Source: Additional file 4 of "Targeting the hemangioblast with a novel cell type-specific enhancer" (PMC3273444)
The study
The authors electroporate chick embryos with eGFP reporters driven by fragments of the chick Cerberus (cCer) regulatory region. They test one fragment, called Hb, as a live marker for hemangioblasts, the proposed common precursors of blood and endothelial cells.

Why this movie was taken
It is a higher-magnification live view of yolk sac blood islands, meant to follow individual cells. A wild-type chick embryo was co-electroporated at stage HH4 with Hb-eGFP (PCR2 construct; green, cells in which the Hb fragment has driven eGFP) and pCAGGS-RFP (red, ubiquitous control showing which cells took up DNA). It was imaged from HH10 to HH11 on a confocal microscope with a 10x objective. Single panel, 3 min per time point, about 4.1 h in total; clock in hours at upper left. Some frames in the file are repeats. Small grid squares are given as "50 mm", presumably 50 µm. White and yellow arrowheads were added by the authors to mark cells they followed.

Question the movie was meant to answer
Where are the green cells, and what do individual green cells do over time?

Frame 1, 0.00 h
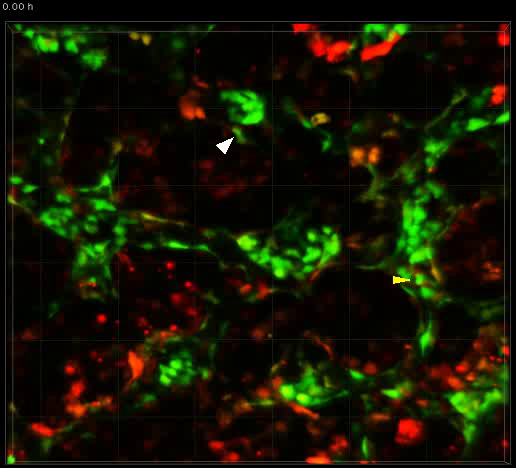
In the chick yolk sac, extraembryonic mesoderm makes the first blood and vessels together. In this tissue, mesodermal cells aggregate into blood islands; inner cells round up as primitive blood cells, outer cells flatten into endothelium, and neighbouring islands link into a capillary plexus that later carries circulation. Whether single hemangioblasts supply both lineages is debated. Hb-eGFP reports cells in which the Cerberus fragment has been active, and because eGFP is stable it also persists in their descendants. RFP shows DNA uptake, so RFP-only cells received plasmid without detectable Hb activity, perhaps partly because they belong to other germ layers.

At HH10 the islands have already formed and are partly connected. Hb-eGFP fills compact clusters of rounded cells, probably blood progenitors, and also spindle-shaped cells whose thin processes bridge clusters around unlabelled spaces, as expected of angioblasts or early endothelium. Both morphologies thus carry the reporter, but this does not show that they share a parent cell. Following individuals can test how they move, divide and change shape: the authors mark a faint cell expressing both reporters beside an isolated cluster (white arrowhead) and a bright, rounded cell at the end of an elongated island (yellow). Flow cannot be judged from one frame.

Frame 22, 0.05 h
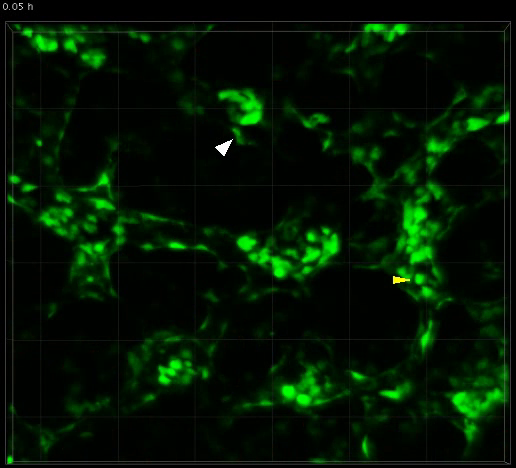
Over these three minutes the blood-island network essentially holds its arrangement: the rounded clusters and their bridging cells remain in place, with no clear division or change of shape. The isolated cluster and the faint cell below it (white arrowhead) shift together by only a micron or two, too little to call migration yet. RFP has not been lost from the tissue; its display was switched off at the same time point.

Hb-eGFP alone shows more clearly which transfected cells used the Hb fragment. The paired cells beside the right-hand island, which looked RFP-dominated, also carry eGFP, whereas many strongly RFP-positive cells show little or none, so DNA uptake alone does not account for reporter activity. Faint, thin eGFP cells partly surround the lower-left cluster, and two slender strands run between the left and central islands. These are probably endothelial cells enclosing blood progenitors and lining a future vessel, but neither a lumen nor shared ancestry is established.

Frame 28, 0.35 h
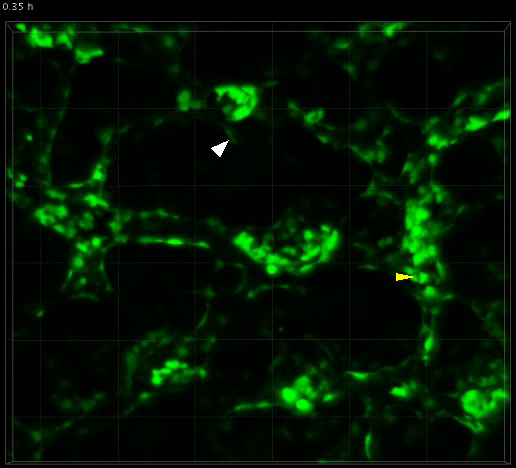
The blood-island network holds its pattern over these 18 minutes while slender, probably endothelial cells show more of its connections. A faint beaded strand now arcs from the left island's upper horn toward rounded cells beside the cluster that earlier notes called isolated, so that cluster is probably linked to the plexus. Those rounded cells brighten within six minutes, too fast to credit to new eGFP synthesis and maturation. More likely they and the strand shifted into the optical section, so a newly built link is not shown.

Between the left and central islands, the lower row of spindle cells now reads as a nearly continuous line, as if the cells were aligning end to end, while the upper row stays patchy. The white-marked cell thins and dims. It may be elongating or tilting out of focus, and with stable eGFP this need not mean lost Hb activity. The yellow-marked cell stays rounded at its island's tip. Left-side islands drift left and right-side ones right by a few microns, which suggests slight tissue stretch rather than individual migration.

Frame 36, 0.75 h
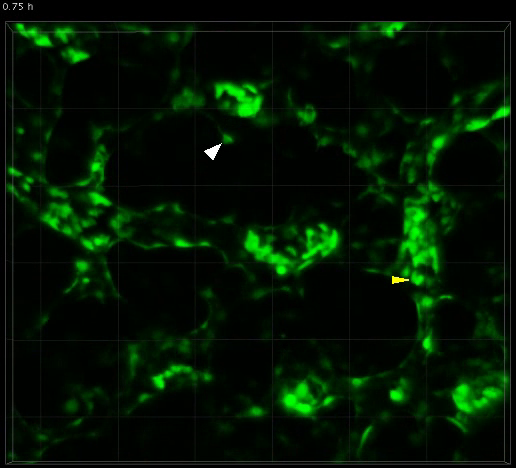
Slender, probably endothelial cells are consolidating the margins of the plexus. Along the stalk below the yellow-marked cell, patchy processes resolve into a thin, smooth edge that curves round the large unlabelled space toward the lower bridging cells. Above, elongated cells similarly border another rounded space. Both rows between the left and central islands now read as nearly continuous lines, the lower reaching under the central island. This fits angioblasts flattening and joining into paired vessel walls, though focus may contribute and no lumen is shown.

The yellow-marked cell stays round, while the cell below it shifts several microns down the stalk. The white-marked cell brightens again at the end of a faint arc, favouring a focus or tilt change over lost reporter. Near the lower right, an elongated cell becomes compact; it could be rounding for mitosis or turning, and no division is visible.

The outward drift I read as stretch has largely reversed, so it does not show sustained tissue expansion.

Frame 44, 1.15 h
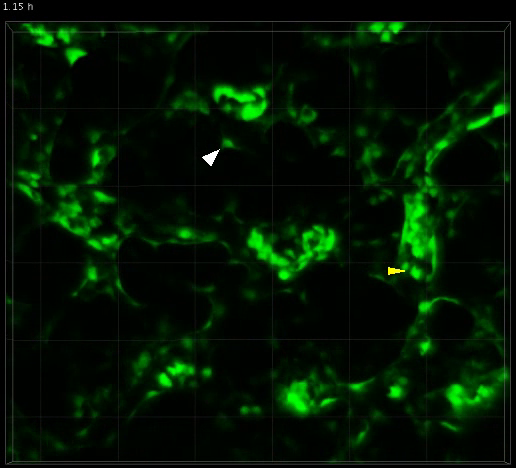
Endothelial assembly and cell proliferation seem to be proceeding together. Low in the field, left of the lower central island, an isolated spindle-shaped eGFP cell rounds up by about 0.90 h, and by 1.10 h two small, adjacent round cells occupy its place. That sequence strongly suggests mitosis, with both probable daughters inheriting stable eGFP, but it does not reveal their fates.

The yellow-marked cell stays round and moves about 5 µm toward the body of its island, but the island's own cells shift 3-5 µm the same way, so it is mostly carried along. The stalk cell below does not follow, so the gap between them widens, as if the stalk were being stretched. The stalk cell's short side process now reads as a smooth arc around the neighbouring unlabelled space, probably endothelial extension. Paired thin edges also emerge along the upper-right branch.

Between the left and central islands, one flat cell becomes plumper and the upper row fades, so the paired-wall reading there is less secure; depth shifts may contribute. The white-marked cell keeps its thin process and moves only a few microns.

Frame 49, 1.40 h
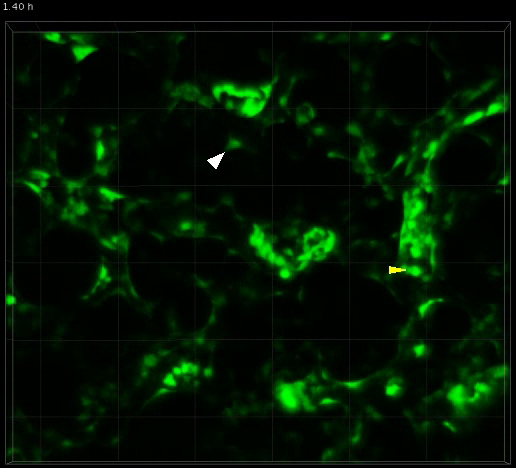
The stalk cell below the yellow-marked cell is reshaping: its rounded body becomes a crescent bent along the neighbouring unlabelled space, while the long thin arc fades and shortens, mostly after 1.25 h. Cytoplasm may be moving into the process as the cell flattens like endothelium, but retraction or tilt could look similar, so my earlier reading of steady extension is less secure. The yellow-marked cell stays compact at the island's tip, and the cell lower on the stalk also stays rounded, showing that neighbouring Hb-eGFP cells keep different shapes.

The left-side islands and their bridging cells shift several microns inward together, while the central island barely moves, which fits tissue deformation more than independent migration. The white-marked cell moves slightly the same way and remains pointed. The lower row between the left and central islands breaks into fragments, further weakening the paired-wall reading. The two probable daughter cells lengthen and draw apart along their shared axis as they dim from about 1.20 h. That is too fast for eGFP turnover; respreading after mitosis probably thins them, with a depth shift contributing, and their fates remain open.

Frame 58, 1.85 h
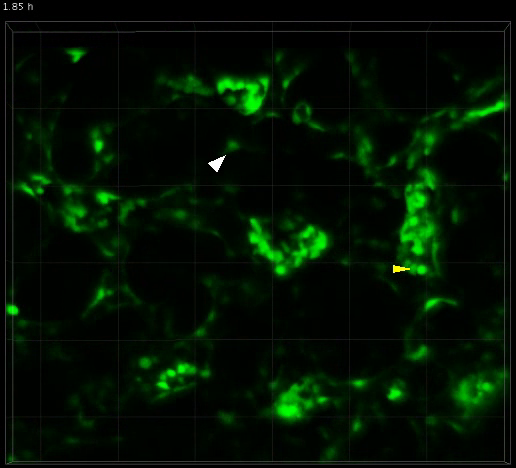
One stalk cell is probably entering division while its neighbour flattens around the same unlabelled space. The lower stalk cell stays a smooth sphere until 1.70 h, shows two lobes at 1.75 h, and by 1.85 h is a bent bar facing the space. A change from one round body to two lobes within three minutes fits cytokinesis better than spreading, though two separate daughters are not yet resolved. A faint arc runs from it toward the upper cell. The upper crescent meanwhile thins and extends its process several microns along the border, as expected of endothelium and against my earlier alternative that it was retracting. The long edge toward the lower bridging cells fades, so it may be leaving the optical section.

The isolated pair that formed at about 1.10 h reappears by 1.50 h as two elongated bodies. They move from about 17 to 23 µm apart by 1.75 h, which supports division followed by spreading.

The yellow-marked cell remains compact at the island tip, shifting only slightly. Beside the upper cluster, a small eGFP ring gains a tail-like connection, perhaps endothelium around an unlabelled cell or cavity. The upper row between the left and central islands reappears as a line, so its earlier fading was not lasting loss.

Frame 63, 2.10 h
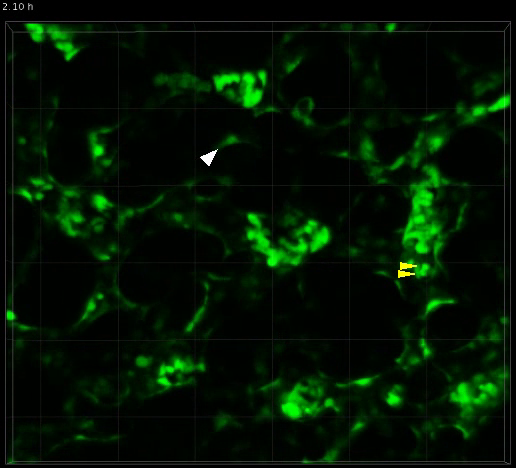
A rounded Hb-eGFP cell at the island tip has probably divided. The yellow-marked cell is a single compact body at 1.90 h and two closely apposed lobes at 1.95 h; the authors mark two cells from 2.00 h. Both probable daughters keep eGFP and stay in the island, as expected of a proliferating blood progenitor, but their fates are not shown. The parent had been round for almost two hours, longer than mitosis normally lasts, so its roundness was probably its resting shape.

The lower stalk cell completes the split that began at 1.75 h: its bent bar resolves by 2.10 h into a bright spindle along the unlabelled space and a dimmer compact body about 10 µm away. Cells on a vessel margin therefore also seem to divide, although overlap with a second cell cannot be excluded.

The white-marked cell meanwhile stretches from a small blob into a thin, arched spindle tapering at both ends, mostly after 1.95 h. This fits endothelial flattening, though tilt could contribute.

Many fine edges and an upper-left cluster appear together by 1.90 h; such a field-wide step suggests a shift in the imaged volume, not new vessel growth.

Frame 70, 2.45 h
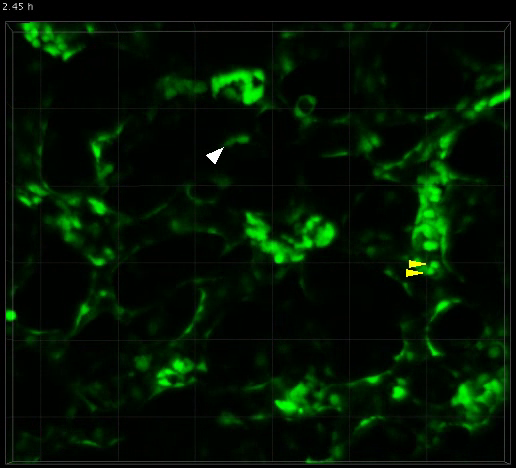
The upper stalk cell and one probable daughter of the lower stalk cell now outline much of their shared unlabelled space, as if endothelial cells were joining end to end around it. The daughter facing the space thins from a spindle into a curved edge, and a thin thread links it to the upper crescent by 2.30 h and persists. Its dimmer partner stays compact beside the stalk, so the two probable daughters already differ in shape, which alone does not show different fates. At the stalk's foot, the bridging spindle cells also become a nearly continuous line. Cell contacts are probably forming between extended processes, though changing focus could reveal existing ones, and neither a junction nor a lumen is shown.

The two yellow-marked cells separate into distinct round bodies by about 2.20 h, strengthening the case for division. They stay side by side and shift about 5 µm with their island, so they are carried along rather than dispersing. Flat cells flank rounded ones in this island, fitting endothelium around blood progenitors.

The white-marked cell stays elongated but loses its fine tail on the side facing the right-hand island, and from 2.40 h it is unequally two-lobed. It could be dividing, or a second overlapping cell could be coming into view.

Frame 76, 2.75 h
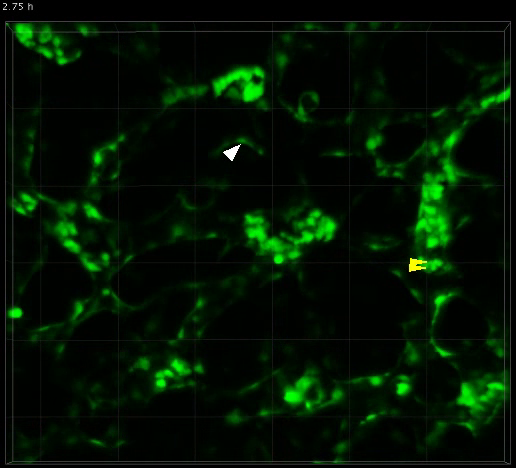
Probable endothelial cells are spreading around several small unlabelled spaces at once, as expected if the plexus is remodelling into vessel-sized meshes. Above the left island, a cell that bulged like a knob from the strand at 2.50 h flattens into a thin arc by 2.60 h. By about 2.70 h it nearly closes a loop with its elongated neighbours. This stepwise sequence suggests cell spreading, though rotation could contribute. Cells also outline a more open, rounded space on the upper-right branch, and a faint far edge appears around the stalk space. These could be vessel lumens or the tissue gaps between vessels; without flow or a vessel marker, neither is shown.

The white-marked cell lengthens from its two-lobed form into a thin arch, extending both ways and regaining a fine tail toward the right-hand island. The authors' arrowhead moves from one end of the cell to the middle of the arch at 2.50 h, so its jump is not migration.

The yellow-marked daughters remain adjacent but now lie more across the island's axis than along it. Repacking or tissue deformation could turn the pair; neither cell visibly flattens or disperses.

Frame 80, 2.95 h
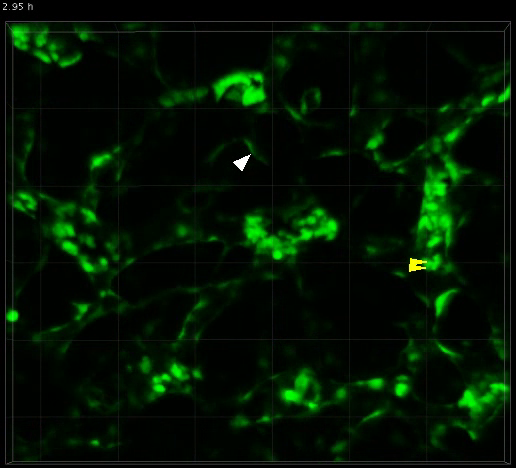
Endothelial-like cells are still changing shape rather than settling into a fixed wall. The upper stalk cell is a crescent with a long process at 2.75 h. By 2.90 h its body is a plump wedge and the process is shorter, while the cell's summed eGFP signal does not fall. Its cytoplasm has therefore probably been drawn back into the body rather than lost from the optical section. A faint thread to the lower cell, now a short spindle, is still just visible, so the end-to-end contact thins but is not shown to break. Above the left island, the thin cell likewise thickens into a compact body and the loop reopens.

In contrast, both rows between the left and central islands become more continuous, reviving the paired-wall reading without showing a lumen.

The white-marked arch is resolving into two arms, joined only by a faint crown by 2.95 h. The authors keep marking the brighter arm facing the right-hand island. This may be one cell dividing while elongated, or two overlapping cells sliding apart.

The yellow-marked daughters draw closer to the island, probably as its cells repack, and stay compact.

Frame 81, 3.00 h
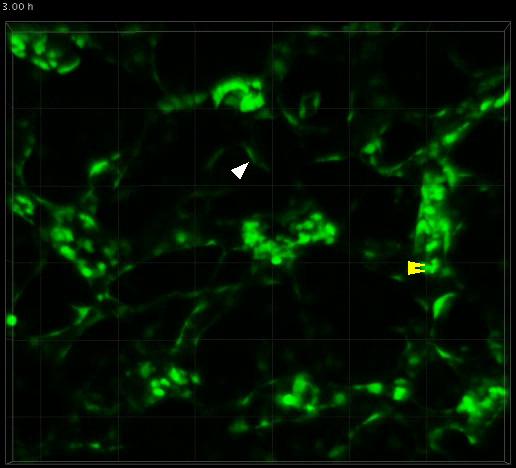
The cells largely keep their shapes over these three minutes while the whole tissue is displaced in a single step. Every island, strand and rounded cell shifts the same way, toward the lower islands: about 4-5 µm for the upper cluster and the cell above the left island, and about 2-3 µm for the central island, the right-hand island and the stalk cells. The neighbouring time points show almost no such movement, so a nudge of the embryo or the microscope stage is the simplest cause. The uneven amounts mean that the soft yolk sac also flexed slightly, but no migration or tissue-driven movement needs to be invoked. The daughters remain compact at their island's tip.

The white-marked arch loses its faint crown, leaving two arms with the brighter one still facing the right-hand island. Tilt could hide a thin middle, but the arms probably now belong to two cells, sisters or neighbours, so my suggestion of a cell body moving along one process is less secure. Below the wedge-shaped stalk cell, the faint thread toward its lower neighbour is still discernible.

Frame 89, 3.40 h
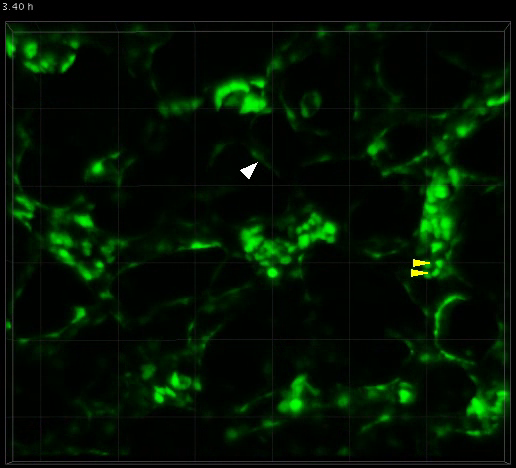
Proliferation continues beside flattening. In the lower bridge, a cell that is round with a thin process at 3.05 h shows two lobes lying side by side at 3.10 h. By 3.40 h one has spread into a thin strand reaching its neighbour and the other is a dimmer, plumper body, so it very probably divided.

The upper stalk cell is flattening again, as expected of an endothelial cell spreading along a vessel margin. Its plump wedge thins from about 3.15 h into a crescent roughly twice as long, with nearly constant summed eGFP, which favours real cytoskeletal reshaping over a focus change. It becomes beaded by 3.40 h, when it almost meets the slender lower cell to form a C around their space; a firm junction is still unproven. A second thin edge appears on the stalk's other side, so the space could be a gap between vessels, with the stalk becoming the vessel. A blob-like cell in the upper row near the central island also becomes a bright spindle.

The yellow-marked daughters separate slightly and realign along the island, but stay compact. The white-marked arms become two bodies about 23 µm apart, and a faint arc now reaches from the upper cluster toward the marked one.

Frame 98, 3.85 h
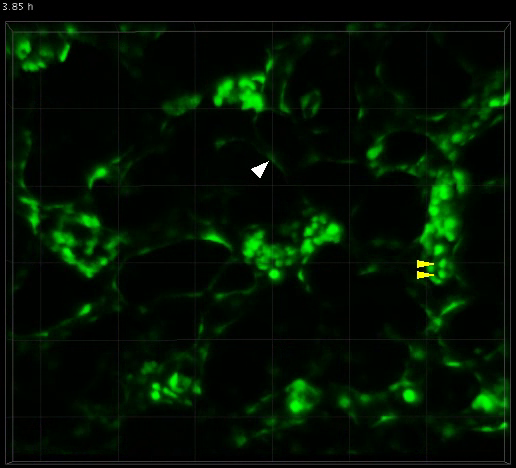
The long upper stalk crescent separates into two bodies. It is beaded at 3.45 h, narrows in the middle at 3.55 h, and by 3.60 h is an upper spindle and a lower bar about 20 µm apart, with little loss of summed eGFP at the split. The earlier plump wedge could then have been mitotic thickening, and this a division along the vessel margin, but two overlapping cells drawing apart would look similar. By 3.85 h the lower body meets a branched strand, so the C-shaped boundary was transient.

Between the left and central islands, the bright upper spindle becomes a tapered, curved cell leaning toward the central island. By 3.85 h the two rows and their cross-links almost enclose one broad unlabelled space. Along the upper-right branch, a slanting strand bends into the lower rim of a rounder space, mainly after 3.55 h. This fits cells spreading and being pulled taut, but neither space is shown to be a lumen.

The yellow-marked daughters stay compact and adjacent. The white-marked cell becomes part of a thin arc running from the upper cluster around a rounded unlabelled space, as expected of a new vessel edge. Its possible sister stays behind as a small separate body, joined to the arc by a faint thread at 3.85 h.

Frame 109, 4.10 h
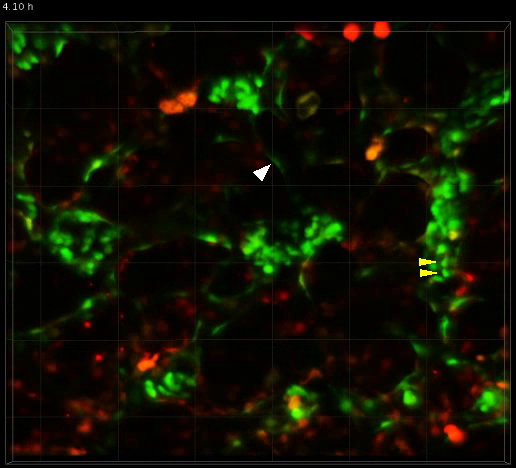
Hb-eGFP cells end the movie still in two behaviours: compact cells staying in islands and slender cells continually reshaping the plexus. At the left island's upper margin, a rounded cell draws out into a tapered cap over about 10 minutes, as expected of endothelium flattening over blood progenitors. Between the left and central islands, the upper spindle shortens and breaks into pieces and much of the lower row fades, leaving only a small loop beside the central island. The near-enclosed space noted at 3.85 h was therefore not stable, or left the optical section.

The yellow-marked daughters remain compact and adjacent about two hours after their probable division. The white-marked cell is a thin line on the arc below the upper cluster; the body that separated from it lies about 38 µm away with a similar RFP-to-eGFP ratio, which fits sisters without proving it. The two upper stalk bodies also stay separate, but only the upper one carries much RFP, which leaves overlap of two cells open. No followed cell is shown producing both blood and endothelium.

RFP display returns within the 4.10 h time point, so this is not new expression. Strongly RFP-positive cells with little eGFP again show that Hb activity is selective; weak RFP in many eGFP-bright islands may reflect uneven plasmid inheritance.

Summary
In the chick yolk sac, mesoderm builds blood islands in which rounded blood progenitors become enclosed by flattening endothelium, and neighbouring islands link into a plexus. Hb-eGFP marks cells with present or past activity of the Hb fragment. At 0.00 h, compact clusters and slender bridging cells already carry it. The main islands persist to 4.10 h, while slender, probably endothelial cells keep remodelling between them. Several Hb-eGFP cells probably divide: an isolated spindle that rounds up (1.10 h), the lower stalk cell (two lobes at 1.75 h, separate by 2.10 h), the compact yellow-marked cell (1.95 h) and a lower-bridge cell (3.10 h). The white-marked cell (2.40-3.00 h) and the upper stalk crescent (3.45-3.60 h) also split into two bodies, less certainly by division. The yellow-marked daughters stay compact and adjacent, carried along with their island. Several meshes nearly closed and then opened, and focus shifts probably explain part of this. The whole field moved in one step at 3.00 h, probably a nudge of embryo or stage. No circulation or confirmed lumen is shown.

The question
Partly answered. Hb-eGFP cells occupy blood islands, as compact clusters, and also the slender margins and bridges of the plexus (0.00, 2.10 and 4.10 h). Many RFP-positive cells show little eGFP, so the reporter is selective. Individual cells stay compact, flatten, or divide, and division is seen inside islands and along margins. The yellow-marked cell is single at 1.90 h, two-lobed at 1.95 h and clearly paired by about 2.20 h, and its daughters stay in the island. The white-marked cell elongates, separates into two bodies, and the marked one ends on a thin arc below the upper cluster. These behaviours resemble blood progenitors and endothelium, but identities rest on shape. No followed cell yields both lineages, so hemangioblast potential is not demonstrated. In other chick work most sister pairs shared a fate, and only 4 of 56 with assigned fates gave one blood and one endothelial cell [PMC2080762].

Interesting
1. The upper stalk cell flattens reversibly: crescent at 2.10 h, wedge at 2.90-3.15 h, long crescent by 3.40 h, then two bodies by 3.60 h. Its summed eGFP stays nearly constant from 2.90 to 3.60 h, so wedge, crescent and split are fairly surely real shape changes rather than loss from view. The wedge may be mitotic thickening of a cell that stays on the wall, or contraction while probing for contacts. Only the upper body carries much RFP at the end, so two overlapping cells remain possible. Nuclear and membrane reporters in full z-stacks would decide.

2. The two bodies from the lower stalk cell differ in shape: by 2.45 h one is a thin edge along the unlabelled space, and the other stays compact beside the stalk. An unequal outcome is what a hemangioblast division might look like, but the compact body is dim and no blood or endothelial marker is present. Low confidence. Photoconverting the parent and staining sisters for lineage markers would test it.

3. The white-marked arrowhead shifts about 30 µm, but this overstates migration. It is moved along the cell at 2.50 h and afterwards follows one of two bodies, while the other stays near the starting site and has a similar RFP-to-eGFP ratio at 4.10 h. Separating sisters joined by a thin thread could lay down a vessel edge. Moderately sure of two bodies, less sure they are sisters; a nuclear reporter would show a mitosis.

